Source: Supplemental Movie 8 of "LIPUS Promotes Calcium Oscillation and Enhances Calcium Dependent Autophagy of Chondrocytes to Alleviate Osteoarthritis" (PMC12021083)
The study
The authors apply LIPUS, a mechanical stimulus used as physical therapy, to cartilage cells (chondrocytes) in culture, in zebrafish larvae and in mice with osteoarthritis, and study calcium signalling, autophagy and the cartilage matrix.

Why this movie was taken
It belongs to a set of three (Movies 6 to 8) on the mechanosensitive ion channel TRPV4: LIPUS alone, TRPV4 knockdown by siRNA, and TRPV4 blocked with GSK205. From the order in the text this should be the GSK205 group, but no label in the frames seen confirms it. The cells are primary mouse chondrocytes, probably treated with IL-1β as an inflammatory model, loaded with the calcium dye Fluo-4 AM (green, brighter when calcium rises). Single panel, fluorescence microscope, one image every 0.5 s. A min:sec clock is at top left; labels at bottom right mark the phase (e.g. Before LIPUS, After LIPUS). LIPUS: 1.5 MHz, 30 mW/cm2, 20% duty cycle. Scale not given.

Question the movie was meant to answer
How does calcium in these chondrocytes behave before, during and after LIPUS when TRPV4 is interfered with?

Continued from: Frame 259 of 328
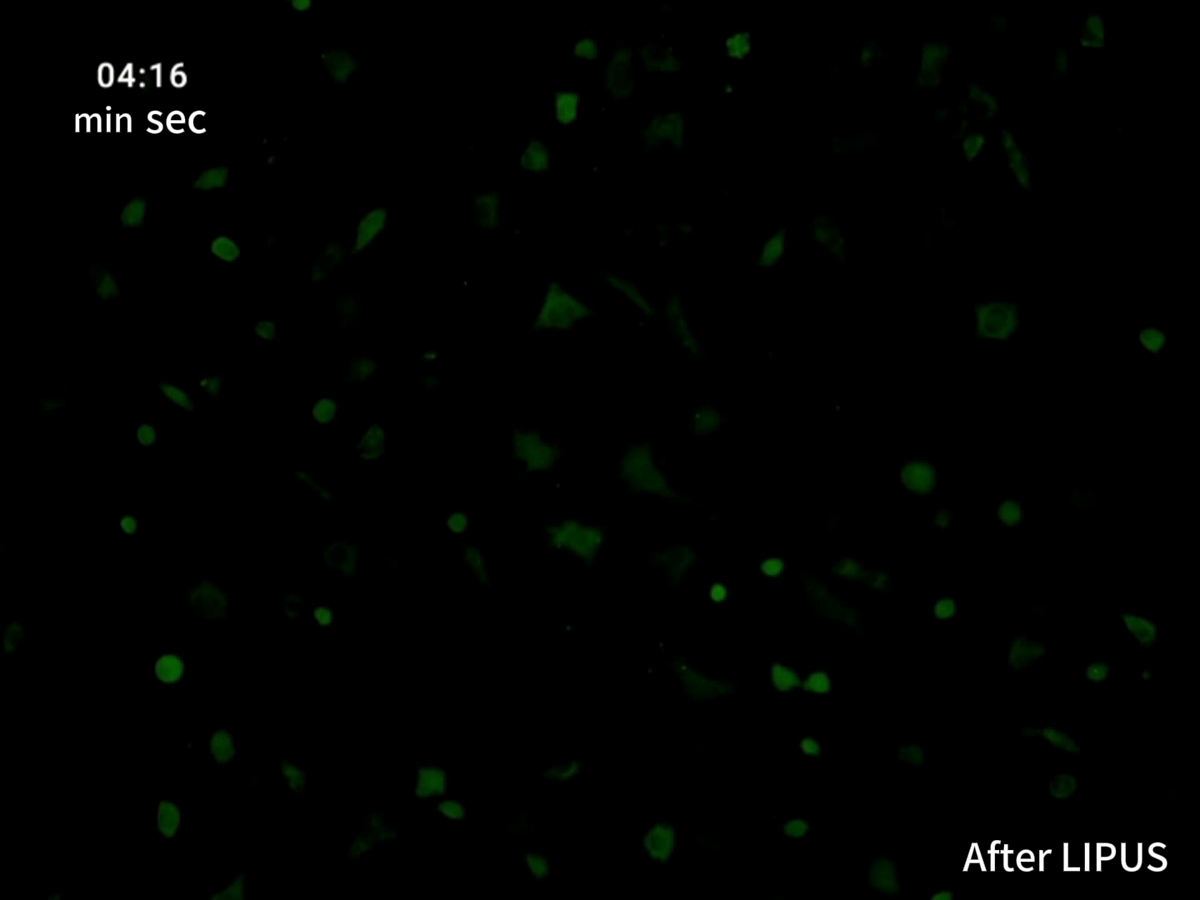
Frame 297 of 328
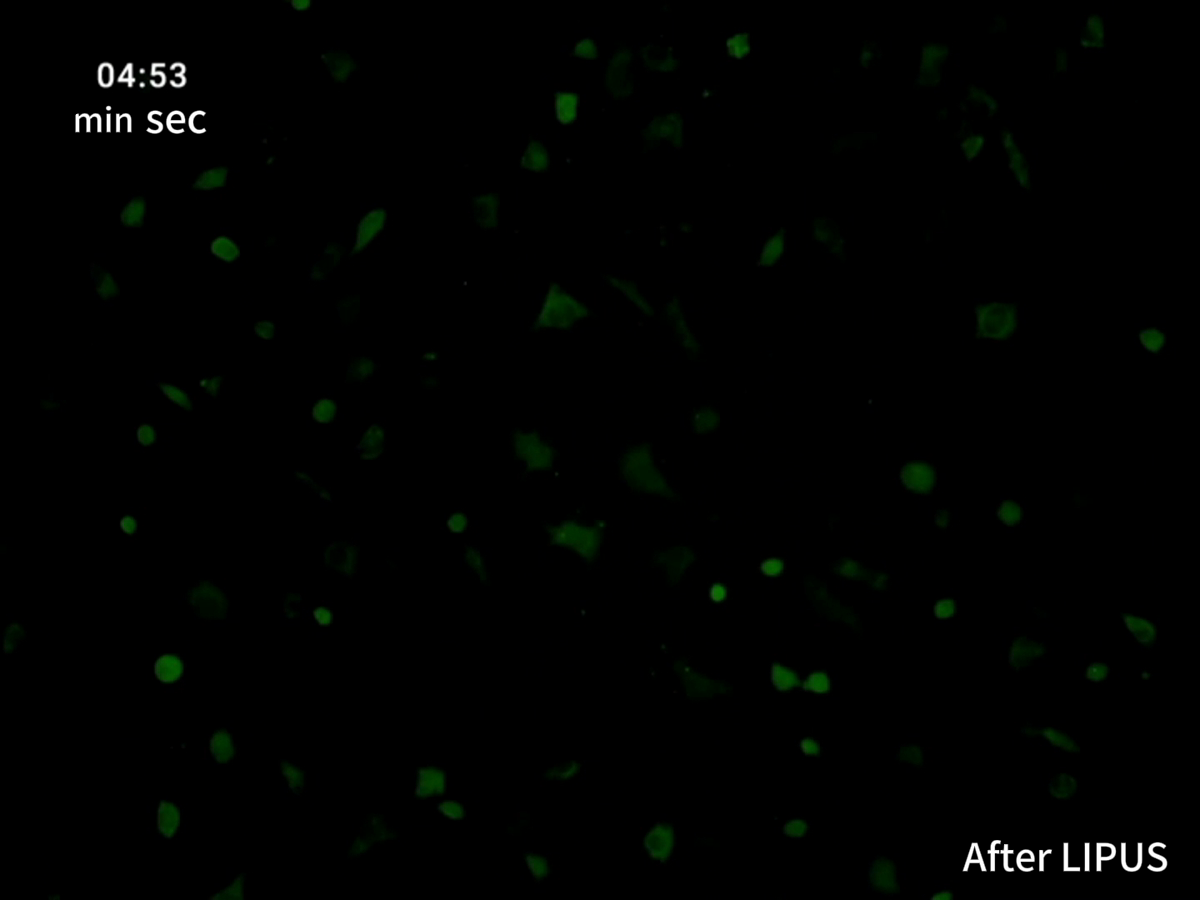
The chondrocytes stay without a new calcium transient, shared rise or wave to about three minutes and 23 seconds after LIPUS. The two cells that fired remain quiet, so a repeat cycle would have to be slower than about two minutes. The dimming of many spread cells is gradual and has no onset tied to LIPUS. Because faint and bright cells lose similar absolute amounts, a falling background probably explains more of it than bleaching or falling calcium.

The large irregular spread cell near the middle of the population seems to change its corner, but the change is the drifting particle pair passing over it, with one bright spot now sitting at that corner. Its margin therefore gives no evidence of active remodelling. The compact lobed cell does change its own outline, becoming rounder while its Fluo-4 level holds. Blebbing or cortical actin contraction, which Rho-family GTPases can drive without a global calcium rise, is a guess for this. At least this cell seems mechanically active while its bulk calcium is quiet, though that does not show that TRPV4 block caused the silence.

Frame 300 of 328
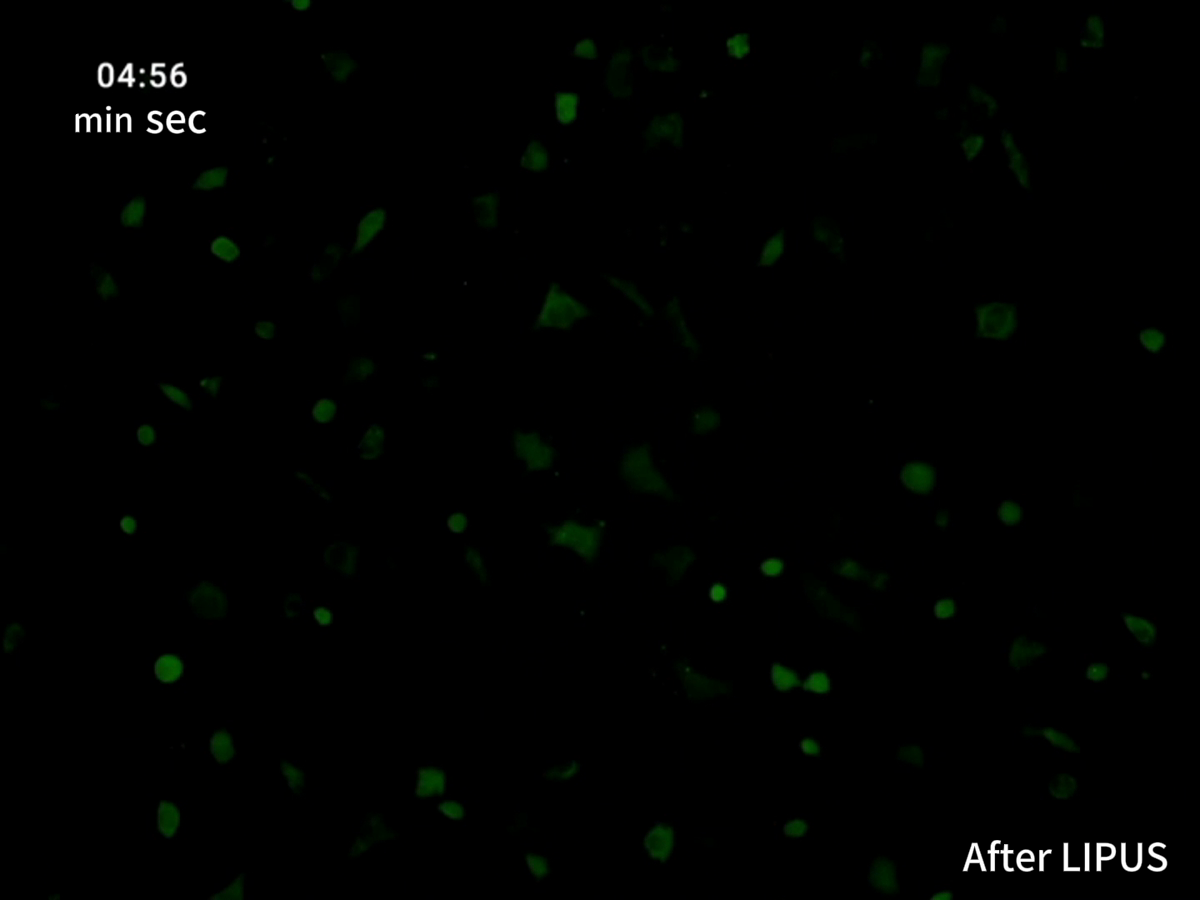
The chondrocytes stay quiet through these three seconds, about three minutes and 25 seconds after LIPUS. Followed second by second, no cell flashes and no neighbour brightens in sequence. With images about a second apart, spikes shorter than a second, or signals confined to the membrane, would still escape.

The two cells that fired earlier remain at their faint baseline, and the outlines of the lobed and irregular cells hold. Shape change in the lobed cell is therefore too slow to see over a few seconds, as expected if gradual cortical remodelling rather than a sudden contraction reshapes it. The quiet still fits TRPV4 block without proving it.

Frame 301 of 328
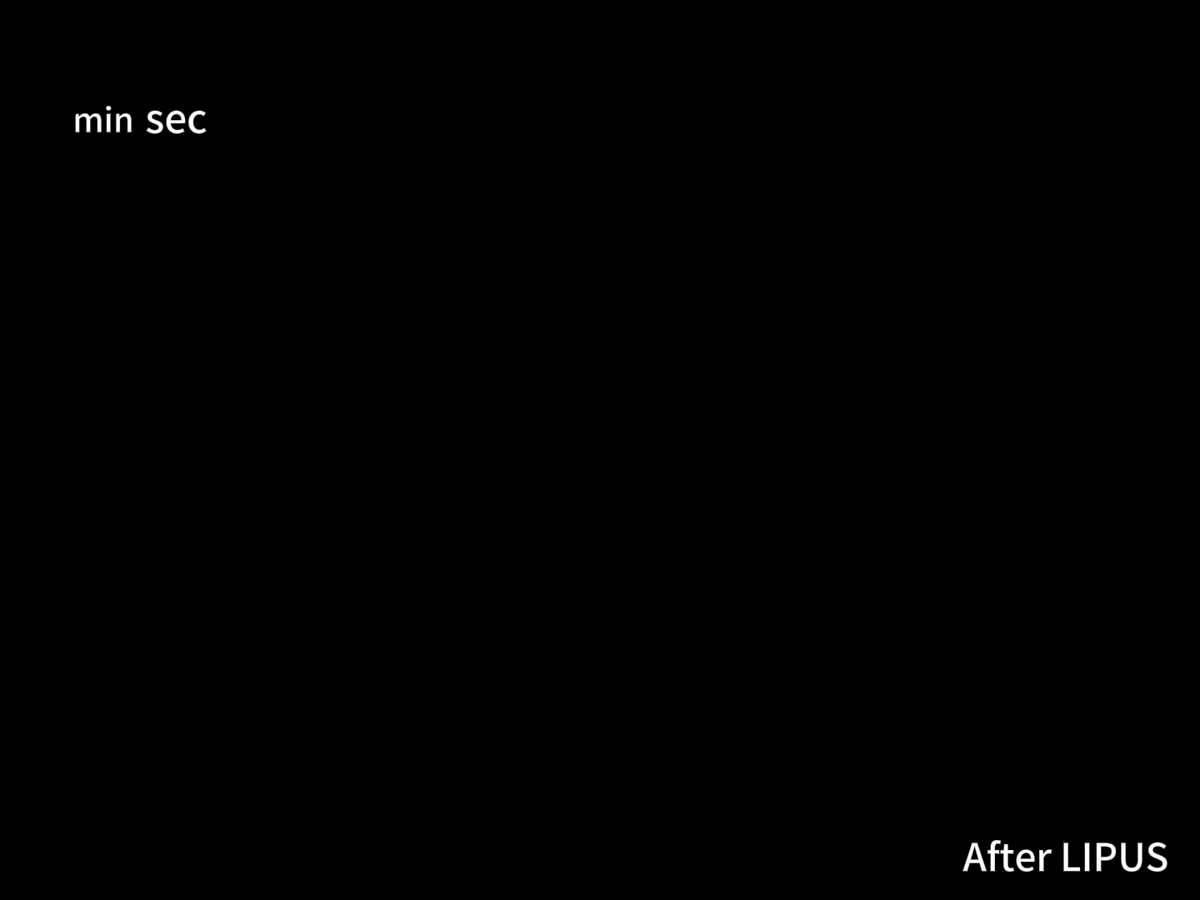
The chondrocytes' last readable state is the quiet one at 4:56, because the recording ends here. Every cell, bright or dim, vanishes in one step together with the clock digits while the captions remain, so this is not a calcium fall. Pumps need seconds to clear calcium, resting cells still show some Fluo-4 signal, and dye leaking from dying cells would not disappear from all of them at once.

Over the whole observed period, the population gave no shared calcium response before, during or for nearly three and a half minutes after LIPUS. Only two cells fired, both after LIPUS: one slowly, peaking at about 2:22, and one abruptly at about 2:31 as a drifting particle met its tip. That fits GSK205 blocking TRPV4 and so removing the entry step that would recruit stores, with PIEZO or ATP routes not visibly compensating during LIPUS. The movie alone cannot separate this from unresponsive cells or weak acoustic coupling; that needs the LIPUS-alone and knockdown movies, plus a positive control. Responses later than this remain untested.

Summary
Resting chondrocytes keep cytosolic calcium low by pumping it into the ER and out of the cell. From other work, mechanical load can open TRPV4, LIPUS is reported to activate it in osteoarthritic chondrocytes (PMC11055729), and the calcium that enters can recruit IP3-sensitive stores. Here no cell fires before LIPUS, which starts between 29 and 30 s. The cells stay quiet through one minute of stimulation and at its end between 1:29 and 1:30, with no shared rise, wave or rebound, and no shared delayed response appears by 4:56, when the readable recording ends. Two cells are exceptions, both after LIPUS. One faint spread cell climbs about two and a half fold from 2:02 to 2:22 and mostly recovers by 2:42. A second, distant spread cell rises by about two thirds between 2:31 and 2:36 and mostly recovers by 3:01. Faint cells fade throughout, from before LIPUS, without a step at its start or end. Most cells keep their shape and dye, which argues against widespread membrane damage. If TRPV4 is blocked, LIPUS probably admits too little calcium to outpace the pumps or trigger release.

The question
With TRPV4 apparently blocked, chondrocytes show no population calcium response before, during or after LIPUS. Frames 1 and 36 show the rest period and LIPUS onset, frame 74 mid-stimulation, frame 107 the offset, and frames 145 to 300 the aftermath. Movie 6, which should be LIPUS alone though no label says so, also shows no synchronous rise. Its cells instead fire scattered transients, some repeating. Rises of more than 30% within about 15 s occur in 7 of 123 cell regions during LIPUS, 6 after and 3 in its rest period. Movie 7, probably the knockdown, gives 1 of 73 during and 4 after; here the count is 0 of 85 during and 1 after, with the other firing cell too faint to be included. The clearest difference is thus fewer single-cell transients, not loss of a shared rise. One field per condition, different cells and some firing at rest limit the comparison. The frames do not confirm GSK205, and unresponsive cells or weak acoustic coupling would look similar. A TRPV4 agonist, an ionophore and repeats are needed. Near-membrane signals could have been missed.

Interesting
The second cell fires just as a drifting particle meets its tip and stalls there, while other particles keep moving. Touch may have opened PIEZO or another route that TRPV4 block leaves intact. I am sure of the transient, fairly sure of the contact and unsure of the cause. Touching cells with a micropipette, with and without GSK205 or a PIEZO1 blocker, would test it.

The first cell has no such contact. It may be spontaneous firing, which chondrocytes in human cartilage also show, in 13 to 47% of cells over 15 min depending on zone (PMC5719003). I am sure of the rise and unsure of its source. Recording without LIPUS, with IP3 receptor inhibition or calcium-free medium, would test it.

One compact cell keeps changing its lobes from the rest period to the end without a calcium rise. Blebbing, from stress or cortical actin contraction, is possible. I am sure of the shape change. LifeAct imaging, ROCK inhibition and annexin V would help.

Faint spread cells lose most of their signal while bright cells lose about a fifth, and one round cell dims by more than half with a patchier interior. The loss is similar in absolute terms across most cells, so a falling background is likely; the round cell may leak or export dye. I am sure of the pattern and unsure of the cause. A ratiometric dye, probenecid and propidium iodide would separate these.

